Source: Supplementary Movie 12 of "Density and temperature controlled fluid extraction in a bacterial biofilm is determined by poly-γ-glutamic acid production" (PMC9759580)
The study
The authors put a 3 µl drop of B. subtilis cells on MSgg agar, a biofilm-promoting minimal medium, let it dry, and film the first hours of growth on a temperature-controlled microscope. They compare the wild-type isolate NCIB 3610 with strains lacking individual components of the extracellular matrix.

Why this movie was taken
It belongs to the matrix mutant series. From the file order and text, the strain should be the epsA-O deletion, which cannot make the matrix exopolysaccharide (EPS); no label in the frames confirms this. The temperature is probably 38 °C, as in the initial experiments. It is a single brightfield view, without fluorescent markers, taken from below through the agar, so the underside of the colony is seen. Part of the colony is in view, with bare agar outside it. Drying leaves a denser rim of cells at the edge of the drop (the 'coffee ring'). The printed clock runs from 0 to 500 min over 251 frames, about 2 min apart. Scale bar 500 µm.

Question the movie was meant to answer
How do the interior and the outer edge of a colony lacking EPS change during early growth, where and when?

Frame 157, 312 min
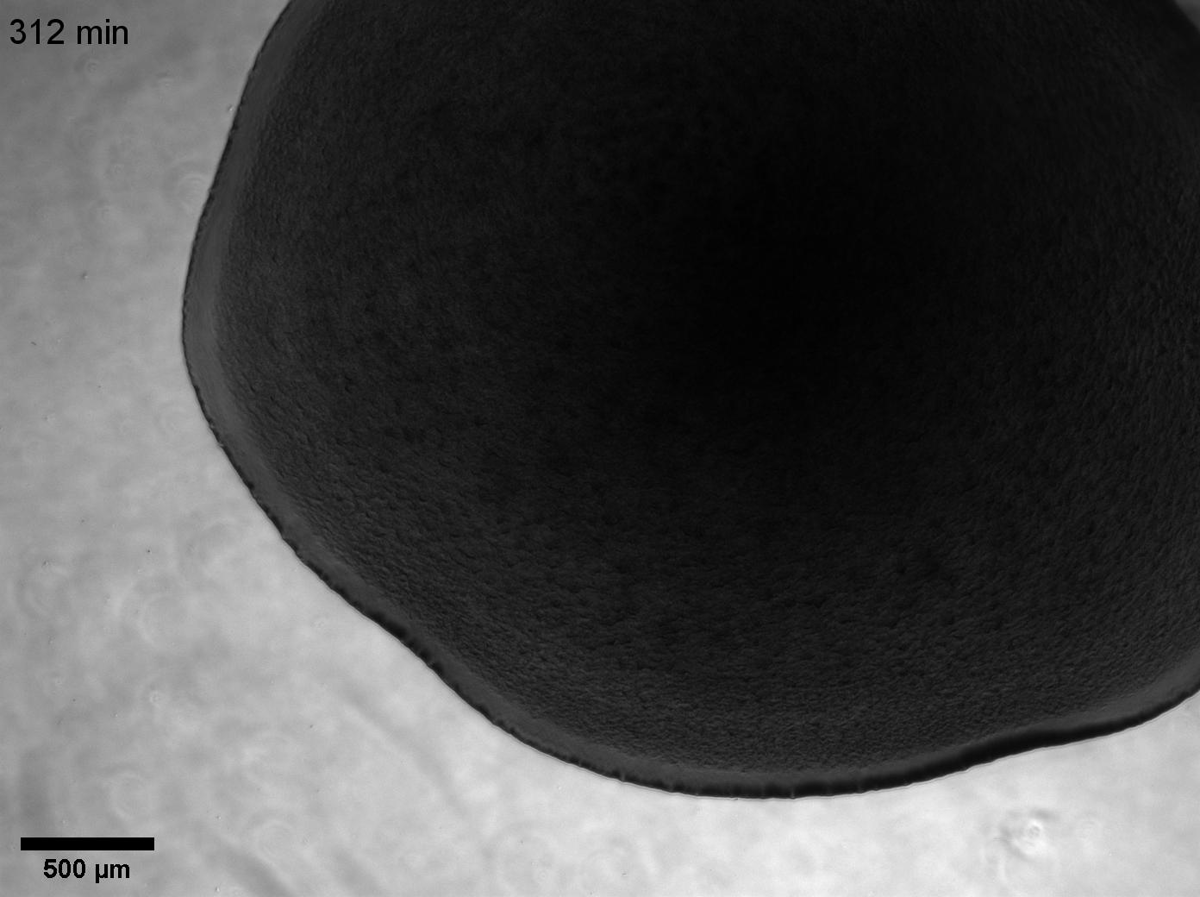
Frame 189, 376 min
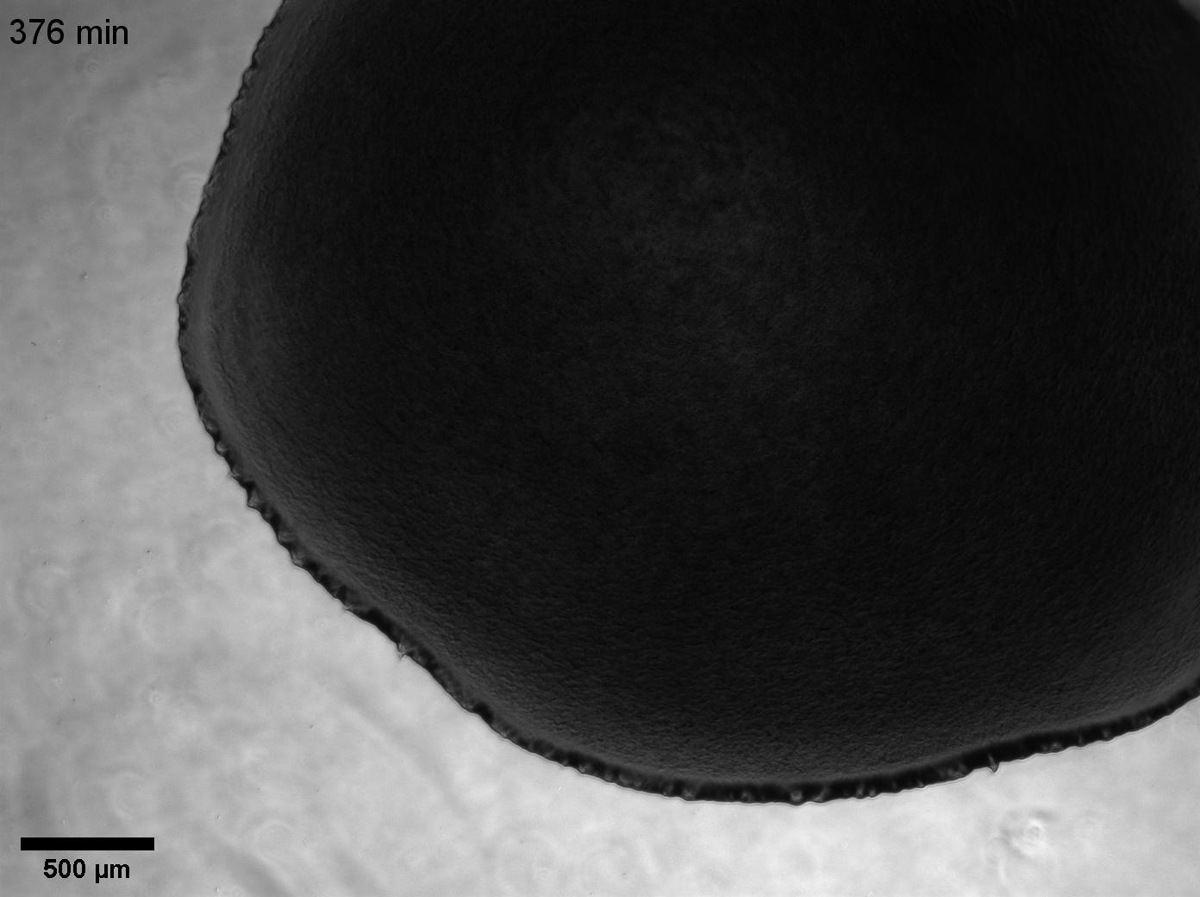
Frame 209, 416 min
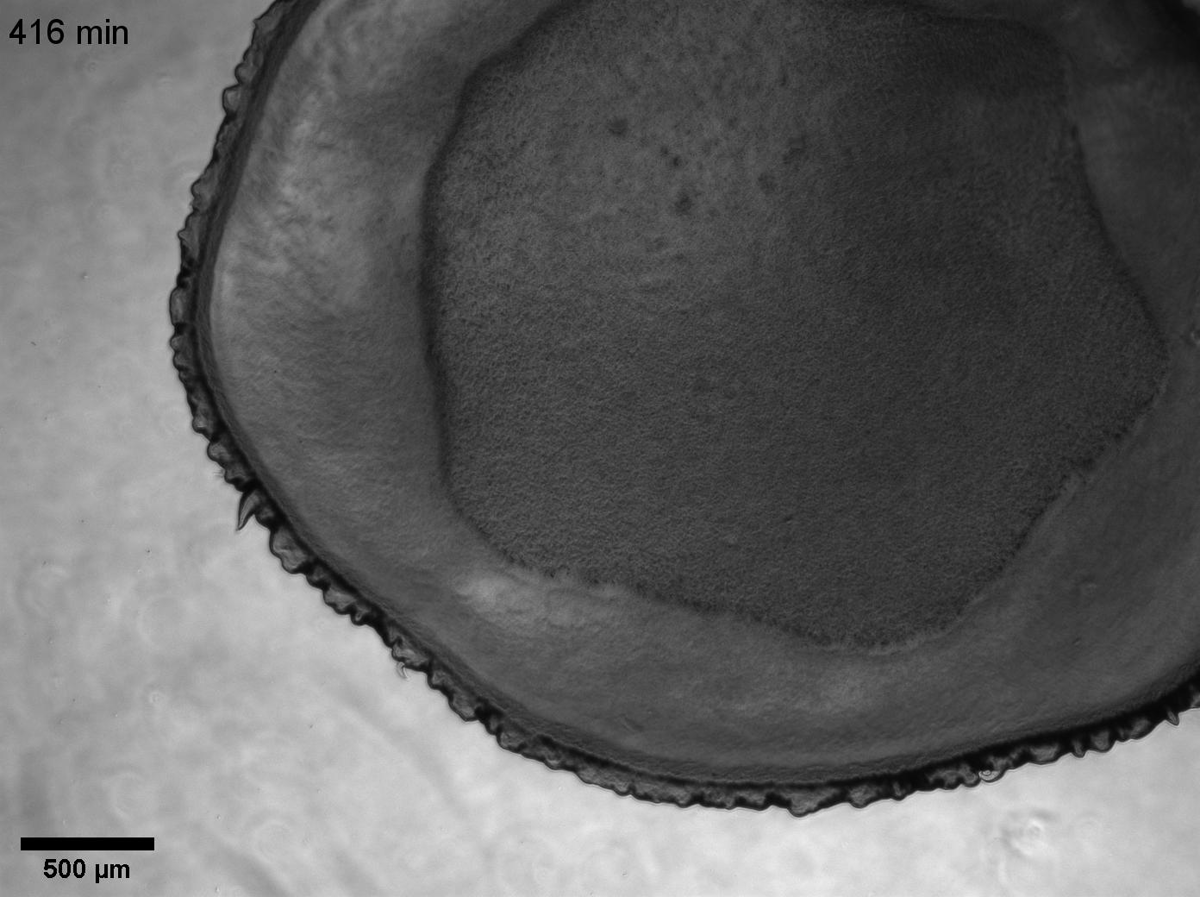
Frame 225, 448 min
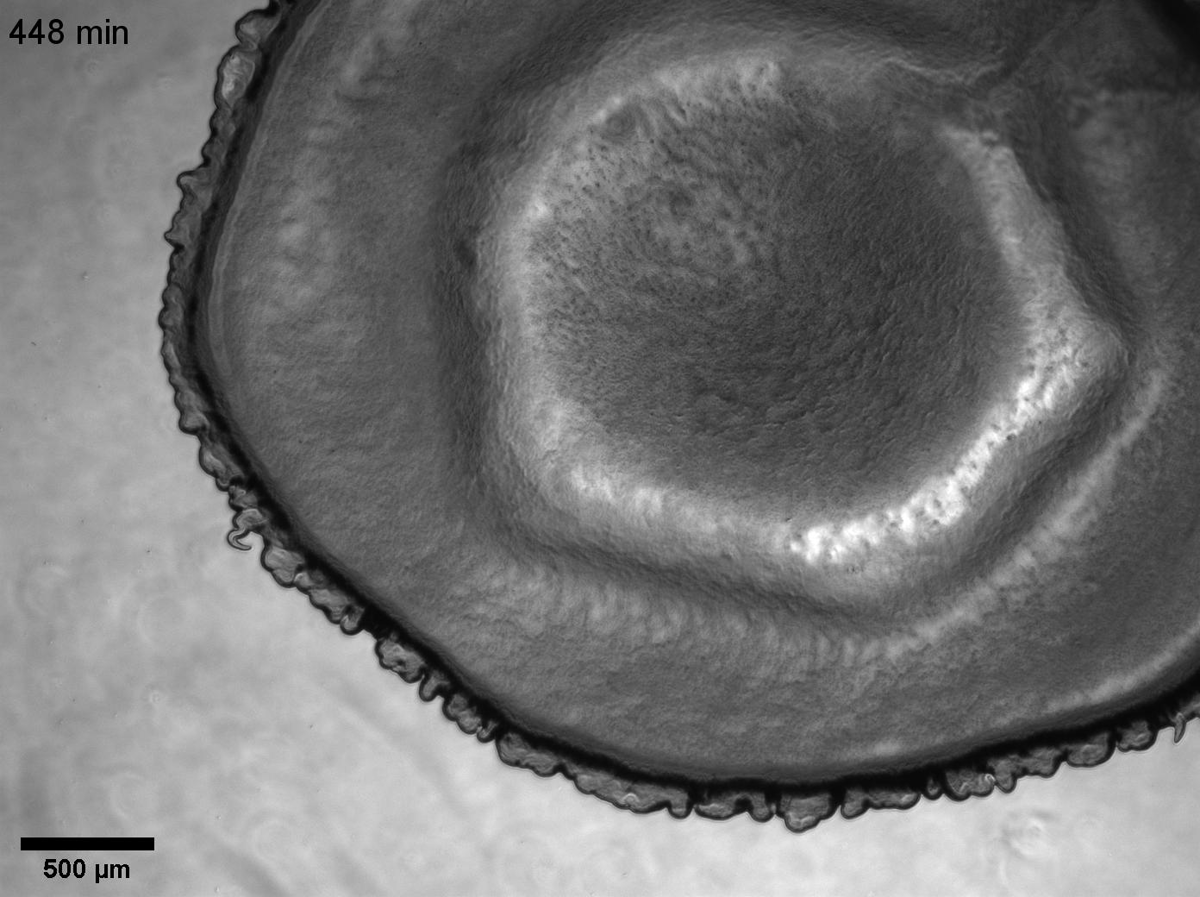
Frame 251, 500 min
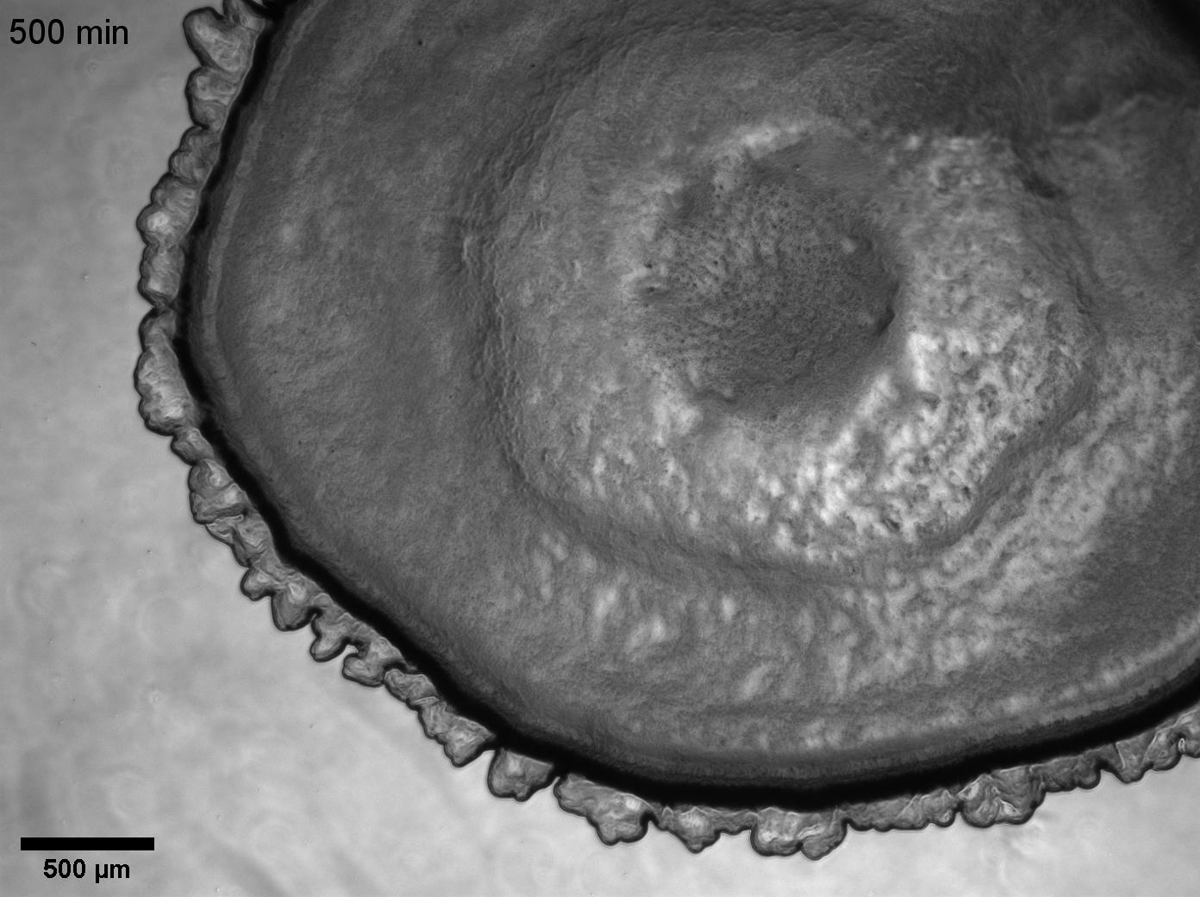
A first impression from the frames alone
Churning stops and the colony turns translucent together, in an inward-moving front. Seen: where a sharp boundary passes (roughly 10-20 µm/min), texture goes from being replaced every 2 min to persisting, and the same cells let through much more light, within about 10 min, while bare agar is unchanged. Growth should make the layer more opaque. Inference: liquid drains or is resorbed, so cells strand and pack, and dense ordered packing or thinning scatters less light; or cells lose swimming power (oxygen, nutrient) and settle; or cells switch from motile singles to sessile chains. A travelling boundary resembles a fluid-to-solid transition of a living suspension more than gradual ageing.

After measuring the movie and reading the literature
A churning colony clears before it stands still
In the one colony available, probably a Bacillus subtilis mutant lacking its matrix sugar, the churning cell mass lets more light through before it stops moving: just before in the outer zone, where stopping spreads inward, and well before in the middle, where most of it stops within about 12 minutes.

No second colony of this strain, height profile, water measurement or high-speed film through the event is available. What follows is therefore one colony and an untested cause.

The colony first floods and turns almost black, then clears again while its cells stop churning. The boundary noted by the first reader is real. Two pale patches appear near 380 min on opposite flanks, merge and spread inward, while bare agar stays constant. Texture that was replaced within 2 min becomes persistent as the zone brightens. In all 5 outer-belt sectors that could be measured, arrest comes later with depth, at 16-20 µm/min.

'Together' is too strong. Half-brightening comes at least 2 min before arrest in 121 of 124 belt tiles, by a median of only 4 min, which two-minute frames barely resolve. In the inner zone it leads by 10 min or more in 180 of 227 tiles, and 210 of 227 are still being stirred at that moment. The measure favours an early time on slow ramps, and by steepest brightening a ring inside the colony brightens most after it has stopped. A control at equal brightness shows that the rise in texture persistence is not caused by the brighter picture.

The inward sequence also ends. Of 227 inner tiles, 174 stop between 424 and 436 min, with no inward order; in 6 of 8 sectors the deepest parts are, if anything, slightly earlier. The visible ring shrinks on through material that is already still.

Clearing before arrest speaks against stopped or packed cells as its cause. Loss of fluid fits, but the interior clears for a long time while churning, the wild type mostly darkens when churning ends, and mound curvature could supply much of the brightness. Why the inner half stops nearly at once, whether oxygen, energy or fluid, is open.

The source paper holds the main result: it names the motility arrest front, says it is clearer in epsA-O and crosses the colony, plots it in Fig. 3c and leaves its mechanism open. I looked at all six figures and the relevant supplement pages and found no mention of the clearing or its timing. Jamming of dense swimmers is known elsewhere, without a clearing front in the passages read. What remains is an optical and timing detail of a reported event, seen once.

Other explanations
1. Surface-shape optics (mound lensing) as main cause of the brightness: about 0.3, overlapping with thinning. For: dark bands, bright ring and polygon edge look refractive, and the ring keeps moving through still material. Against as a full account: texture truly becomes persistent at equal brightness, 0.09 to 0.86.
2. Stopped cells settle or pack, and that clears the layer: about 0.1. Against: half-brightening follows arrest in 0 of 375 tiles, and 210 of 227 inner tiles are still below 0.3 at half-brightness. For: some brightening continues after arrest.
3. Shared oxygen, energy or regulatory limit stops the inner half: about 0.35 for the inner arrest. For: 174 of 227 inner tiles stop in 12 min without clear order. EpsE is excluded by the authors. Untested.
4. Crowding into a glass, as in dense E. coli: about 0.1; should not by itself make the layer clearer (inference).
5. Lamp, exposure or splice artefact: below 0.03.
6. Correlation rising because the picture is brighter: below 0.03 in the interior after the equal-brightness control. In places darker than about 20 the low score may partly be camera noise; the claims rest on brighter tiles.

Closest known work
Nearest: PMC9759580 (source paper, opened). Same: the arrest front in epsA-O, probably this recording, reported and plotted. Left over here: that clearing comes before arrest, and that the inner half mostly stops within 12 min without a clear inward order.
PMC11238424 (opened at passages): swimming E. coli jam into a glass as density rises. Same: dense swimmers stop. Differs: flat microfluidic wells; no clearing or travelling front in the passages read.
PMC7963483 (opened at passages): B. subtilis swarms jam and form multilayers in a kanamycin gradient, a step towards biofilm. Same: locally density- and stress-driven slowing. Differs: antibiotic-driven, adds layers; no clearing in the passages read.
PMC9486643 (opened at passages): matrix-mutant colony time-lapse; mentions fluid cavities with swimming cells; no arrest front in the passages read.
PMC6491038 and PMC13524836 (not opened, abstracts only): thin-film theory of fluid uptake in swarms and biofilms; PGA hydrogel ejecting B. subtilis cells. Related settings only.

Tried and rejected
Repeats in Movies 16, 17, 18: same recording cut early, or ends before arrest. Wild-type Movie 1 with the same score: the dip is shallow (annulus medians to 0.79, about 306-314 min) and fades by about 370 min; too weak to decide direction, so the wild-type outward front was neither confirmed nor refuted. Artefact checks: lamp, splice, threshold 0.4-0.6, brightness bias. My earlier statement that the fastest brightening mostly leads by 2-6 min was narrowed: it holds along rays in the belt but reverses in the bright-ring zone. My earlier bottom speed of 29 µm/min is a single-line fit; sector fits give 16-20. A check failed on an import. Literature searches gave no clearing front.

